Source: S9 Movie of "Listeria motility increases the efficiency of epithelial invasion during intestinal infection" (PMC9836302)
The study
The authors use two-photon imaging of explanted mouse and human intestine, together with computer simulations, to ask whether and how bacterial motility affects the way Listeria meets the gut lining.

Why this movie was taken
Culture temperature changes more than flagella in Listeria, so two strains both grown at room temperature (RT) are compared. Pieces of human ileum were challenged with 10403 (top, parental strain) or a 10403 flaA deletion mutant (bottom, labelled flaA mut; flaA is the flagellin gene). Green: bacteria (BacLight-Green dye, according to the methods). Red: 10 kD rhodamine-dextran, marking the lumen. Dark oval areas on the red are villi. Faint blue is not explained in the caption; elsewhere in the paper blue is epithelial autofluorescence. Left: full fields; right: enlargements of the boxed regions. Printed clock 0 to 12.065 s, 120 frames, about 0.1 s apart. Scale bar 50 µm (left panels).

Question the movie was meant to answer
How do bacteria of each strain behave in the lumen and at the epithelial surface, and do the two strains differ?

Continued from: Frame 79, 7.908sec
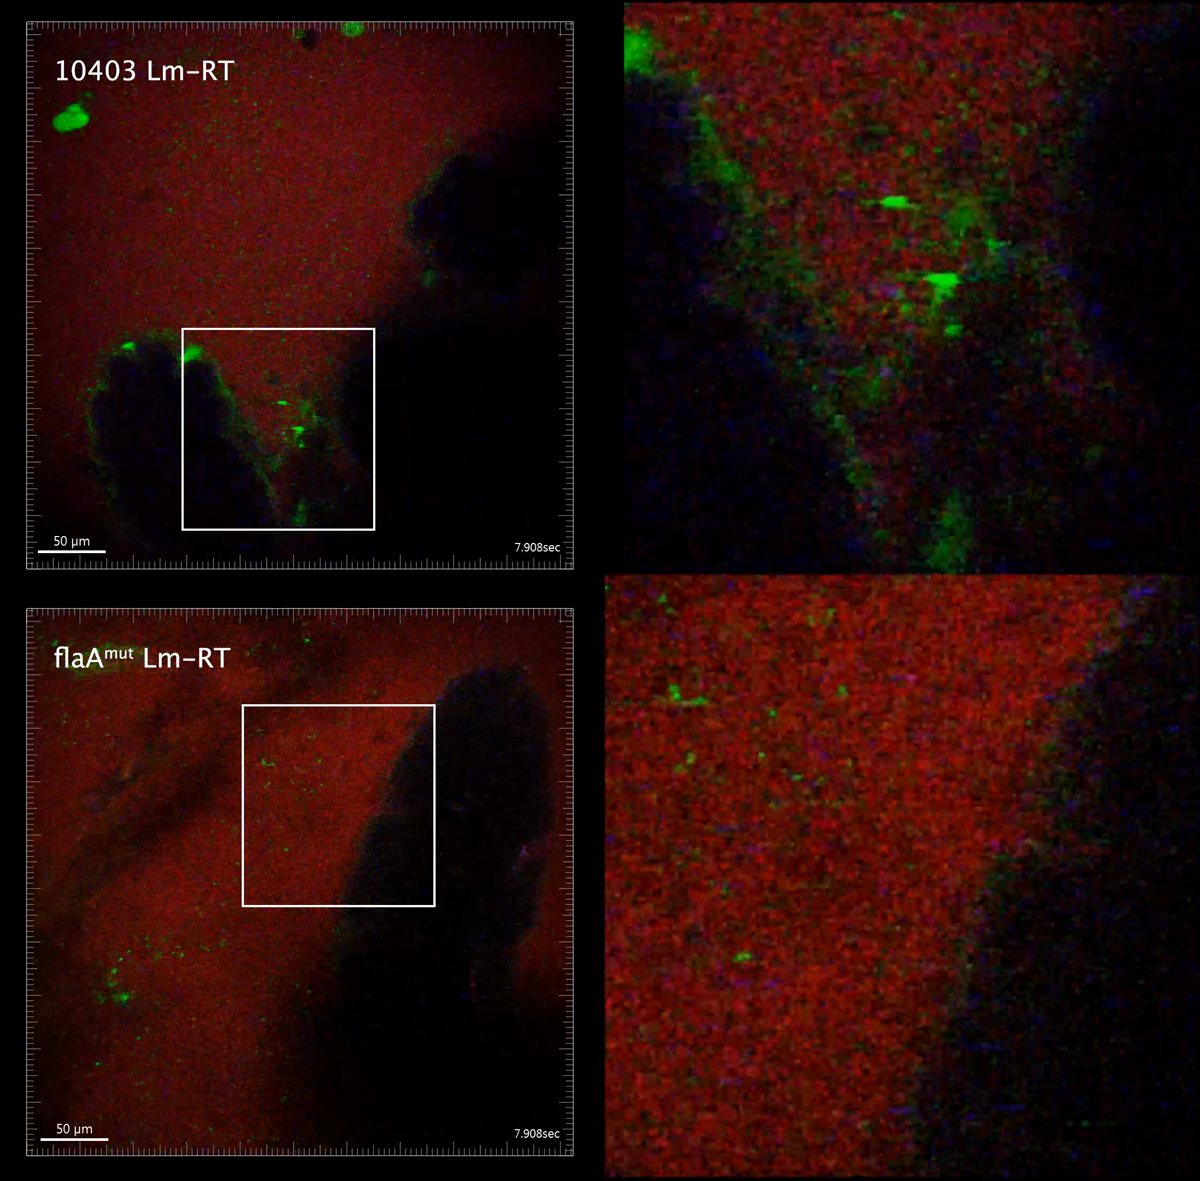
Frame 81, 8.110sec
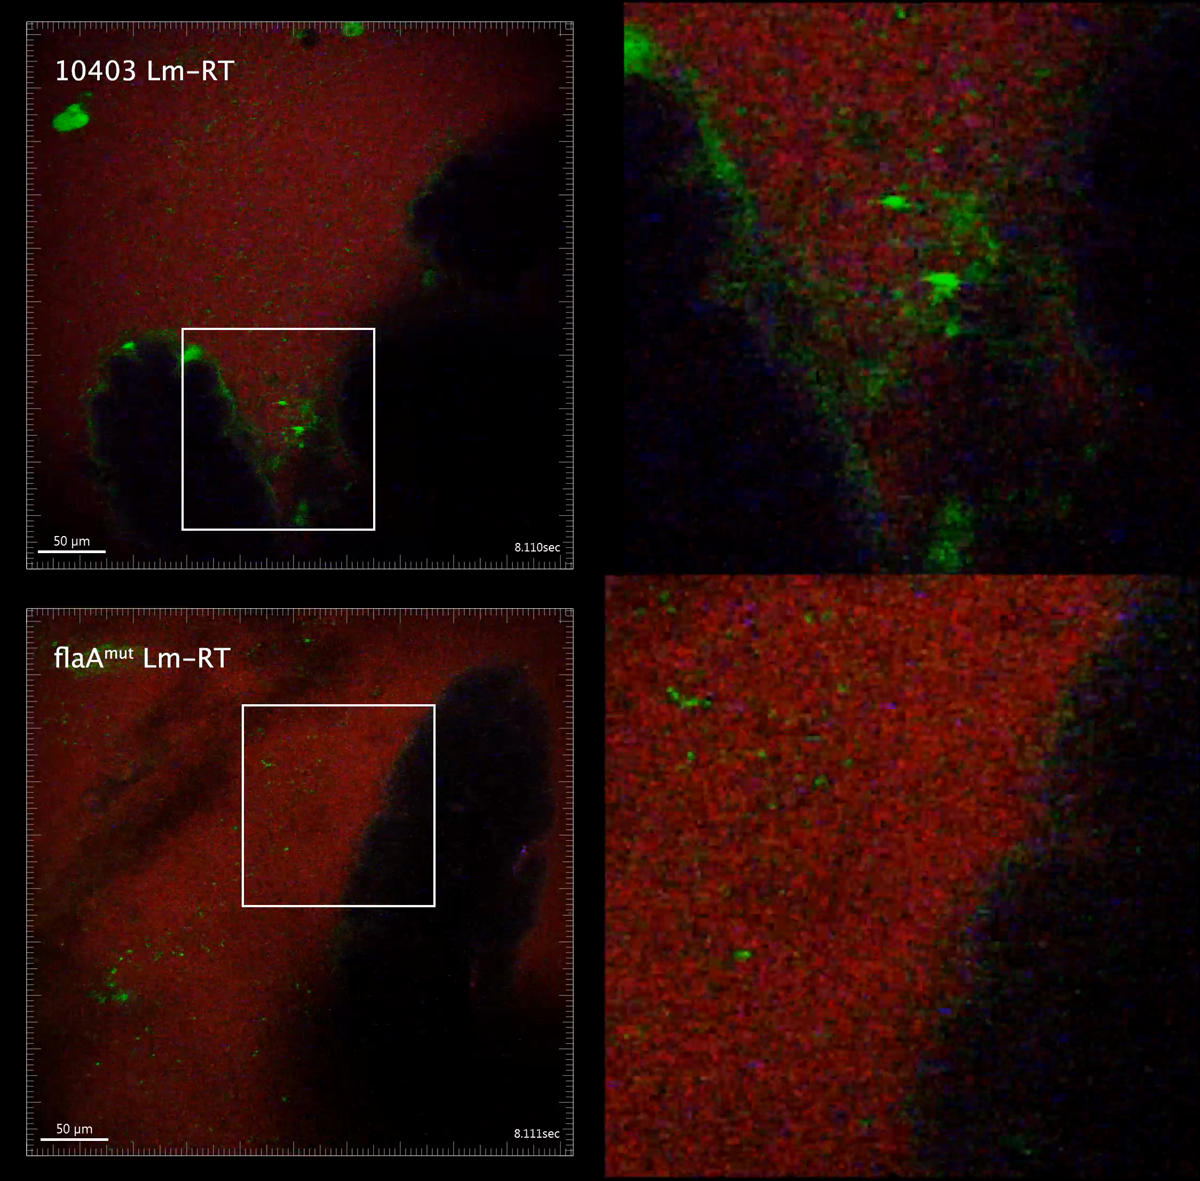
Neither strain visibly redistributes in these 0.2 s, when a 10 µm/s swimmer would cover only about 2 µm. The flaA mutants keep their arrangement: the small cluster, the bright cell nearer the villus base and two cells just below the cluster stay within about 1 µm. On the villus side, one spot is lost while two others show about 6 µm or more closer to the epithelium, then hold still for the next tenth of a second. Read as travel, this would need some 60 µm/s followed by an abrupt stop, so these are more likely separate mutants tilting or bobbing through the optical plane, or noise. One of them may be the villus-side cell that faded at the end of the last interval.

In the parental sample, the cleft bodies, the spot beneath them and the deeper patch remain lodged. The BacLight haze along the villus flank flickers without steady gain, and the interval is too short to judge runs in the lumen.

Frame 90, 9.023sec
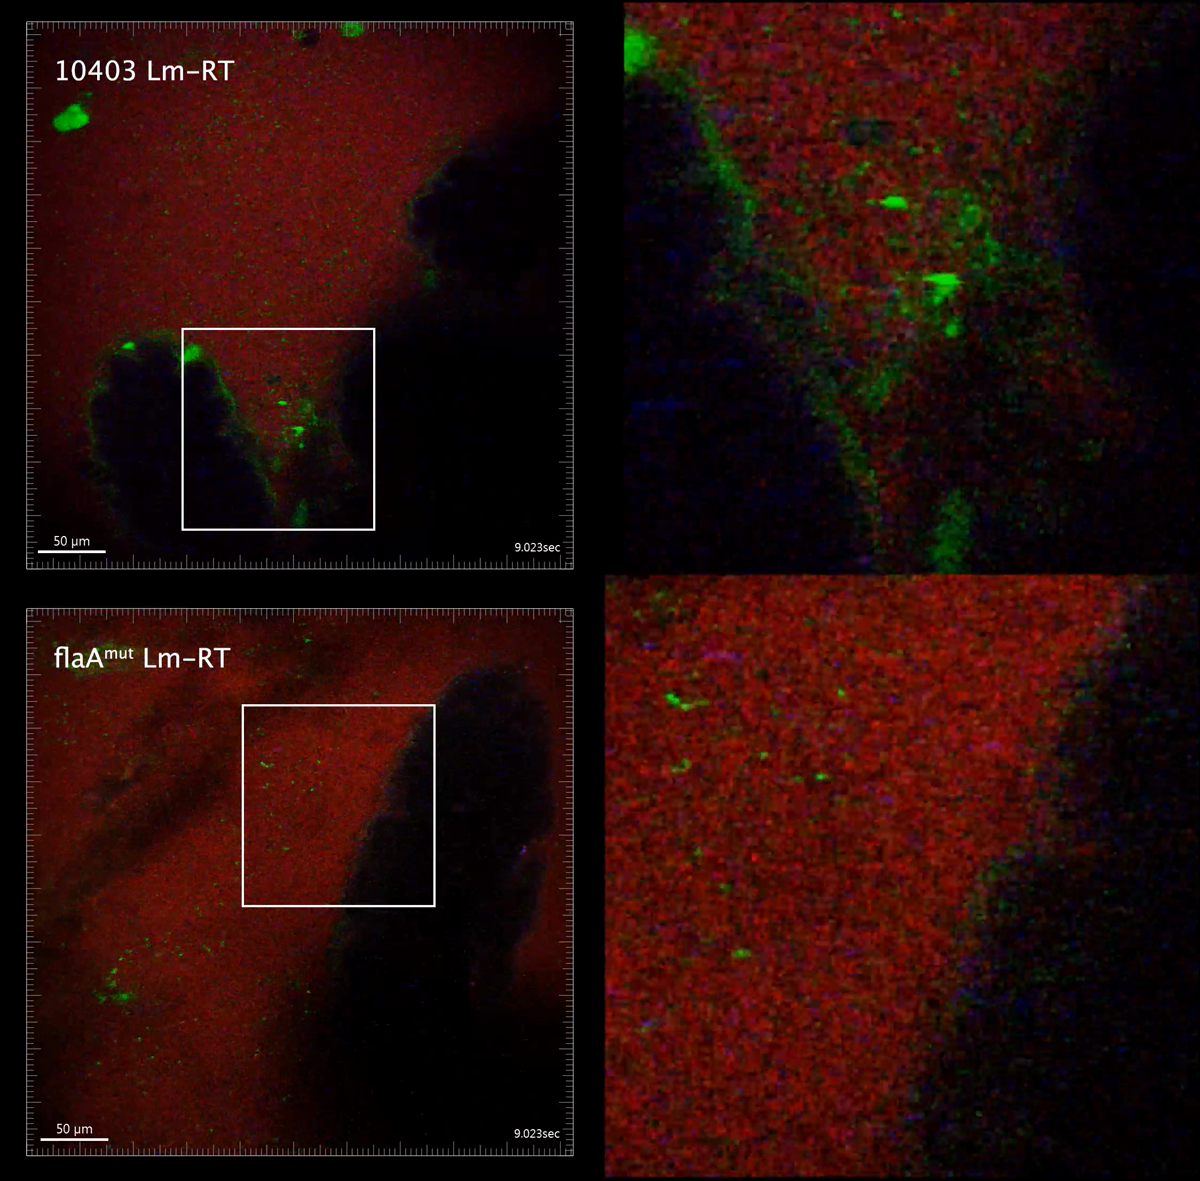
The flaA mutants still jostle without travelling, and this 0.9 s interval is informative because a 10 µm/s swimmer would cover about 9 µm. The bright cell nearer the villus base and a cell between the small cluster and the villus stay within about 1 µm. Two fainter spots come into view, one on the villus side of the cluster within about 0.2 s and one some 15 µm up the lumen from the basal cell after about 0.5 s. Both then stay within 1 to 2 µm, although the first dims at times. Repeated appearance in one place makes noise less likely and favours mutants bobbing or tilting into the optical plane. The cluster keeps its bent outline.

In the parental sample, the cleft bodies, the spot beneath them and the deeper patch remain lodged. The round dextran-poor spot is distinct again in its old place, supporting a shed cell or mucus. The BacLight rim shows no steady gain. The dim cells in open lumen exchange more than the mutants over this interval, in line with the swimming seen earlier, though none gives a clean run here.

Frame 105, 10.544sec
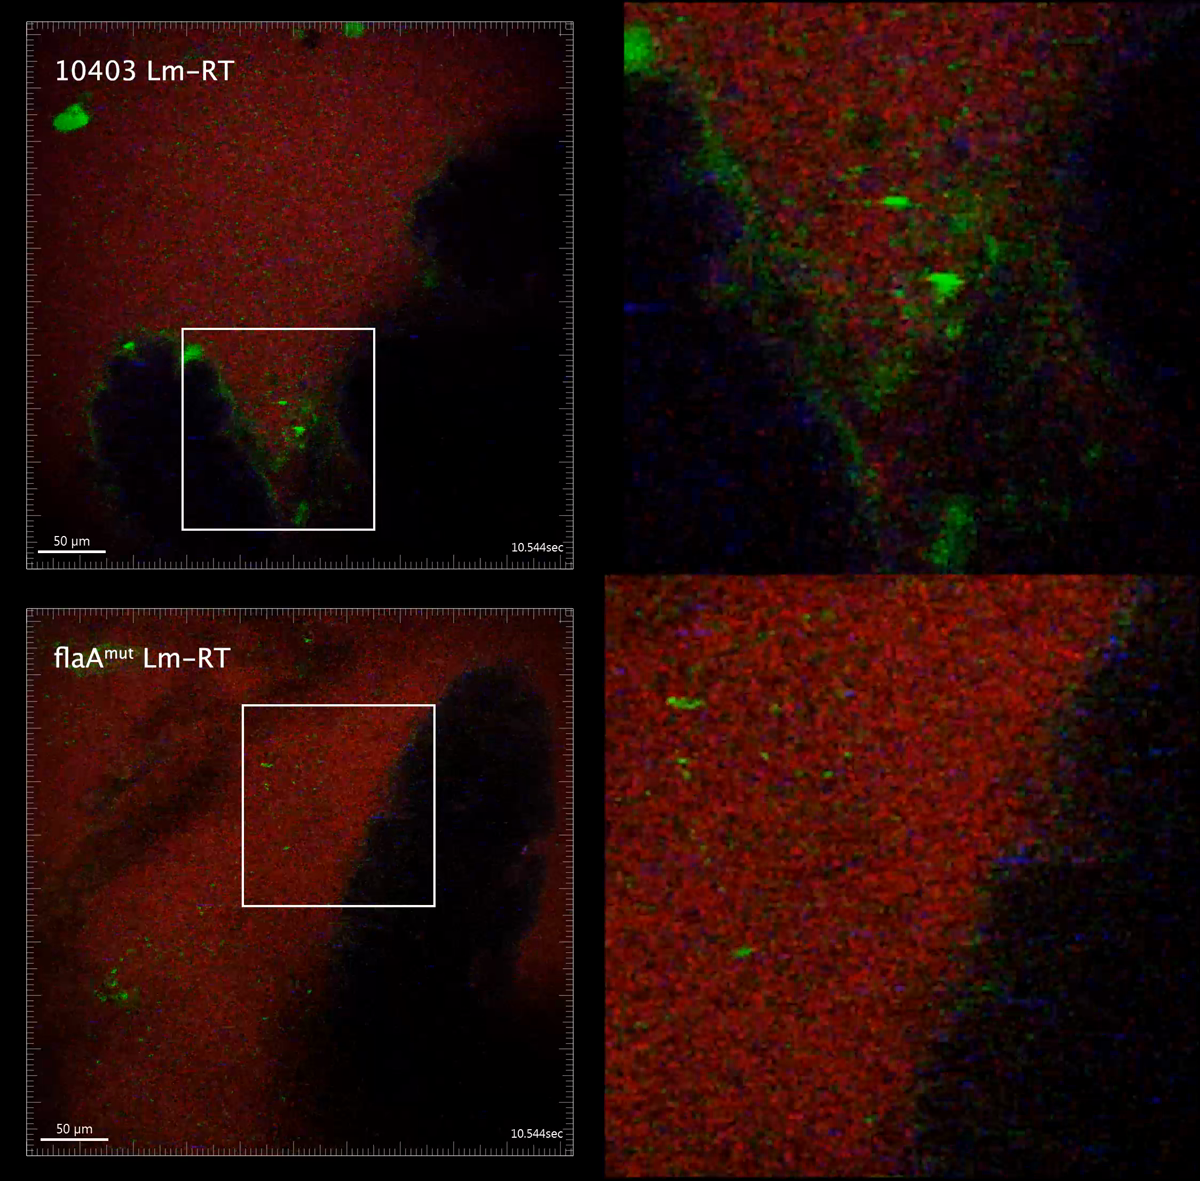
The flaA mutants still go nowhere over 1.5 s, matching the longest test so far: a 10 µm/s swimmer would cover about 15 µm, yet the bright cell nearer the villus base and a cell between the small cluster and the villus stay within about 1 µm. The spot some 15 µm up the lumen from the basal cell persists for about 0.5 s, then disappears without a path toward the epithelium, so it probably bobbed back out of the optical plane. A villus-side cell also fades. Another spot about 6 µm away shows intermittently, once while faint signal remains near the first, which favours separate cells over one hopping. The cluster's bend flattens into a nearly straight bar late in the interval, as a flexing or tilting chain would.

Parental bacteria again swim in the open lumen above the cleft. One covers about 7 µm in 0.6 s, roughly 11 µm/s, and another about 8 µm in 0.6 s, roughly 13 µm/s, both heading away from the cleft. Both cleft bodies and the deeper patch remain lodged, while the spot beneath them weakens in place. The BacLight rim flickers without steady gain, so no arrival at the villus surface is seen.

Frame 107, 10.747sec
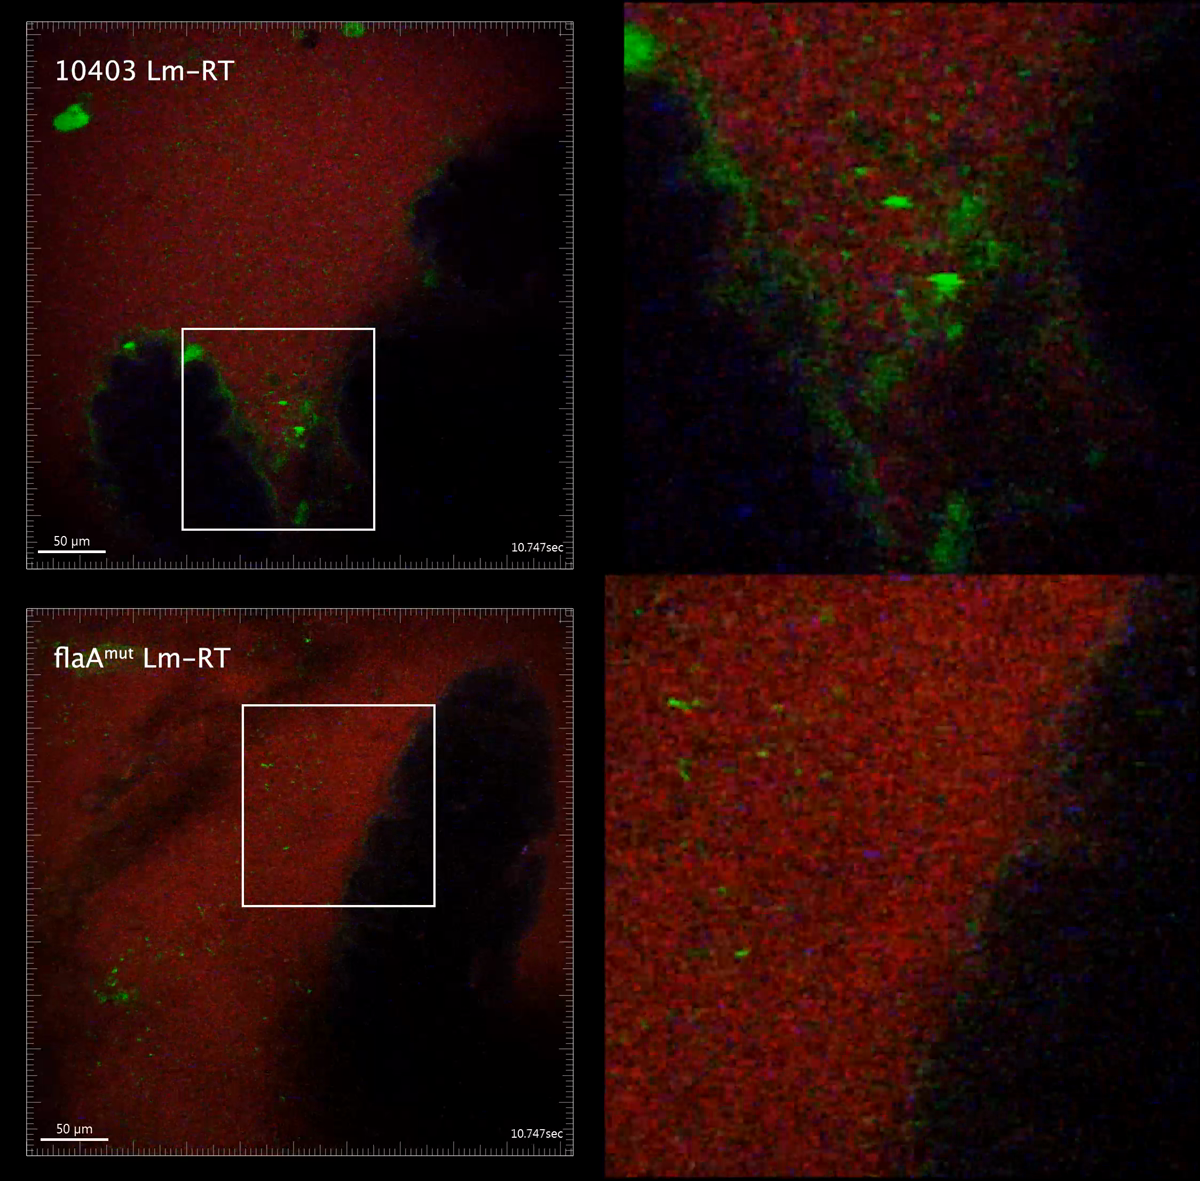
Neither strain visibly redistributes in these 0.2 s, when a 10 µm/s swimmer would cover only about 2 µm. The flaA mutants continue to jostle in place. A spot returns about 15 µm up the lumen from the cell nearer the villus base, matching the one that vanished earlier; if it is the same cell, it left the optical plane and came back without being carried toward the epithelium. On the villus side of the small cluster, one cell drops out for a tenth of a second and reappears within about 1 µm, while its neighbour holds position but dims. The cluster stays a nearly straight bar apart from flicker in its outline.

In the parental sample, the cleft bodies and deeper patch remain lodged, and the spot beneath them regains signal in place, so its weakening was not dispersal. The BacLight haze looks stronger in places, but this frame is smoother, so that is not new recruitment. The interval is too short to follow runs in the lumen.

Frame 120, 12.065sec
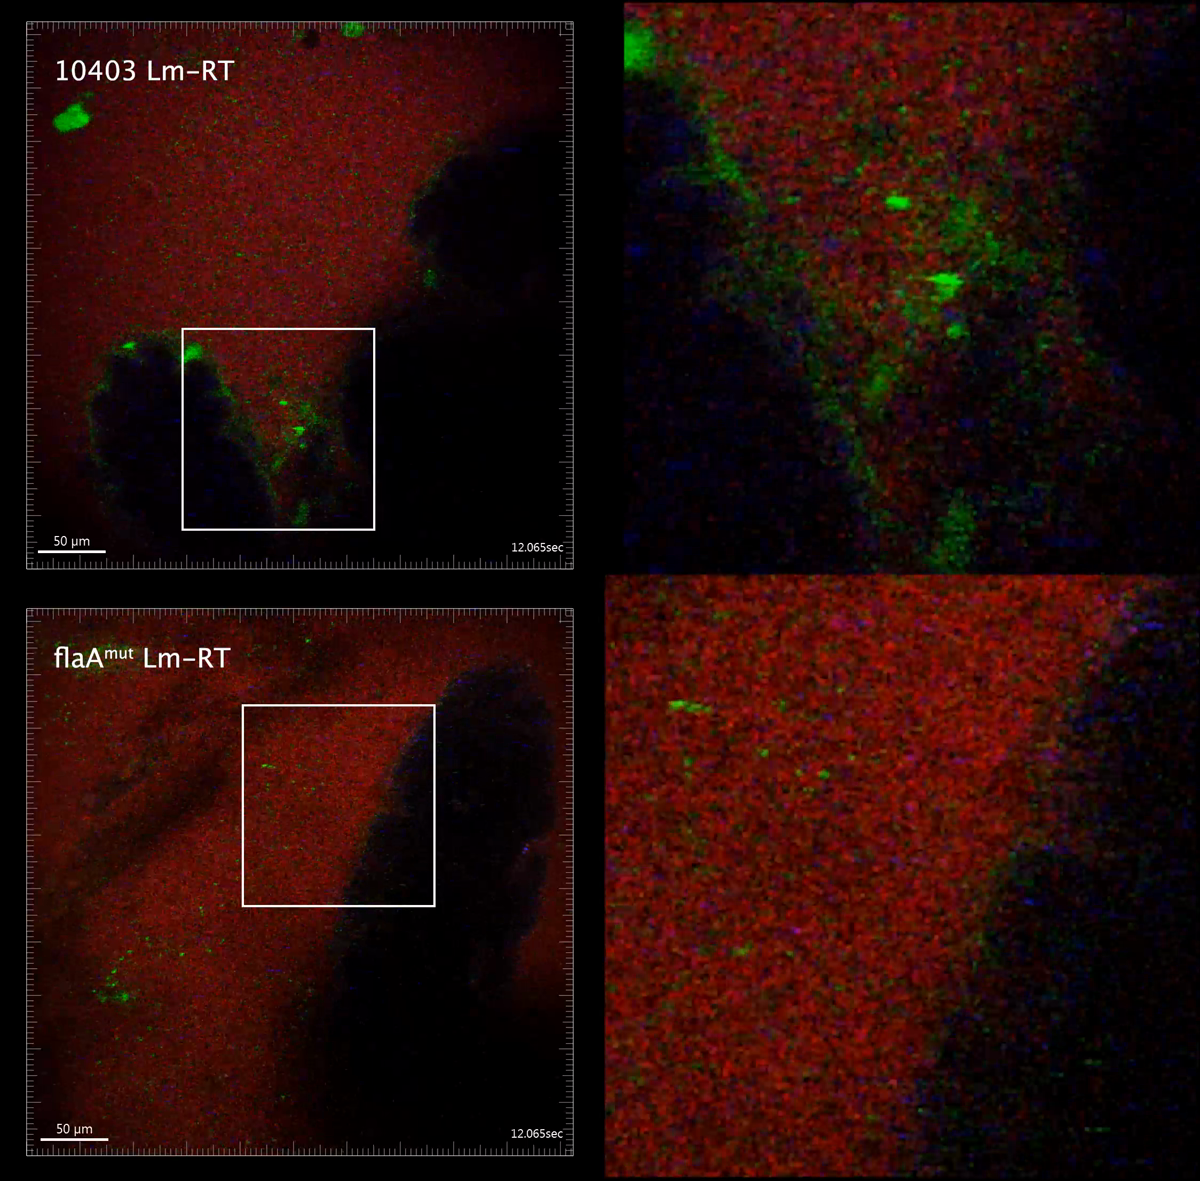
The flaA mutants end the movie as they began, jostling in open lumen. In these last 1.3 s a 10 µm/s swimmer would cover about 13 µm, yet the cell nearer the villus base stays within about 1 µm, as do two cells between the small cluster and the villus. The spot some 15 µm up the lumen from the basal cell fades again. Another mutant, closer to the epithelium, appears, holds still for roughly half a second, then drops out, as a cell bobbing through the optical plane would. The cluster remains a straight bar.

In the parental sample, a bacterium crosses the lumen about 20 µm above the upper cleft body, covering about 10 µm in 0.7 s, or 14 µm/s, toward the side of the rimmed villus but still far from it. The cleft bodies, the spot beneath them and the deeper patch remain lodged, and the BacLight rim shows no steady gain.

Over 12 s, then, the mutants behave as expected without flagella, while some parental Listeria swim in short directed runs and others stay lodged between the villi. Earlier swimming and trapping in mucus could have put them there, but no run is seen to end at the epithelium, and clumping or villus geometry could contribute.

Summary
Ileal villi exclude dextran, so their epithelium forms a sharp border to the lumen. Listeria must reach that border before it can invade. Both strains were grown cool, when 10403 normally makes flagella; the flaA mutant lacks flagellin and should only diffuse or drift.

At 0 s, parental BacLight signal lines a villus, fills the neighbouring cleft and dots the open lumen, while mutants lie mainly in open lumen. Mutants shift about 1 µm or less over most compared intervals, dimming and returning as cells bobbing through the optical plane would, and followed cells end about 1–4 µm from where they began. A straight 10 µm/s swim would give roughly 120 µm. Their small cluster slowly opens into a bent chain and ends as a straight bar, probably flexing or tilting.

Parental cells are of two kinds. Some in the lumen make short directed runs, about 5–11 µm in 0.4–0.7 s, at roughly 9–18 µm/s and on different headings. The bright bodies in the cleft stay lodged; they, the villus flank and a clump in the lumen shift together by about 1.5–2 µm, which is sample drift. The BacLight rim does not gain signal; on the upper flank it dims by about a fifth, perhaps by bleaching.

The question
The strains differ in behaviour as well as distribution. Parental runs are seen in the lumen, for example at 2.5–3.2, 2.8–3.4, 5.7–6.3, 9.9–10.5 and 10.7–11.5 s. Away from the cluster, whose two ends can mimic movement, the mutants show almost no comparable paths. After about 2 s the pattern of parental spots correlates only about 0.3 with itself, against nearly 0.8 for the mutants. Mutant non-swimming is well supported, especially across 5.576–7.096 and 9.023–10.544 s.

What happens at the epithelium is answered only in part. No followed run ends on the villus, no attachment or scanning along it is resolved, and the rim is a smooth line that the mutant villus also has more weakly, so it may be partly autofluorescence or dye. Swimming may have delivered the cleft bacteria before imaging, but bacterial density, clumping or villus geometry could contribute. Dim cells and noise mean only the clearest runs can be counted, and one field per strain cannot separate these causes.

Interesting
1. Two bright clumps sit near the parental villus tip throughout. Bacteria might collect at cell-extrusion sites, where other work shows E-cadherin becomes accessible to Listeria (PMC2869327). Confidence is low, since these could be dyed debris. Test by staining luminally accessible E-cadherin and bacteria, then comparing tips with flanks.

2. Swimming and lodged parental bacteria lie within tens of micrometres of each other, and one swimmer stops abruptly in the lumen at about 6.3 s. Mucus or shed material, such as the round dextran-poor spot that persists above the cleft, could trap arriving swimmers. Persistence is clear, but trapping is a guess, and dark tissue could be out-of-focus villus. Test with a mucin label, optical sections and mucus removal.

3. The mutants also form a dense group in the lumen away from the villus, beyond the enlargement. Aggregation or matrix trapping therefore does not require flagellin, so clumping alone cannot indicate swimming. Confidence is moderate that a group exists, low about its cause. Test with a mucus label, sparse inocula, and complemented and paralysed-flagella strains.

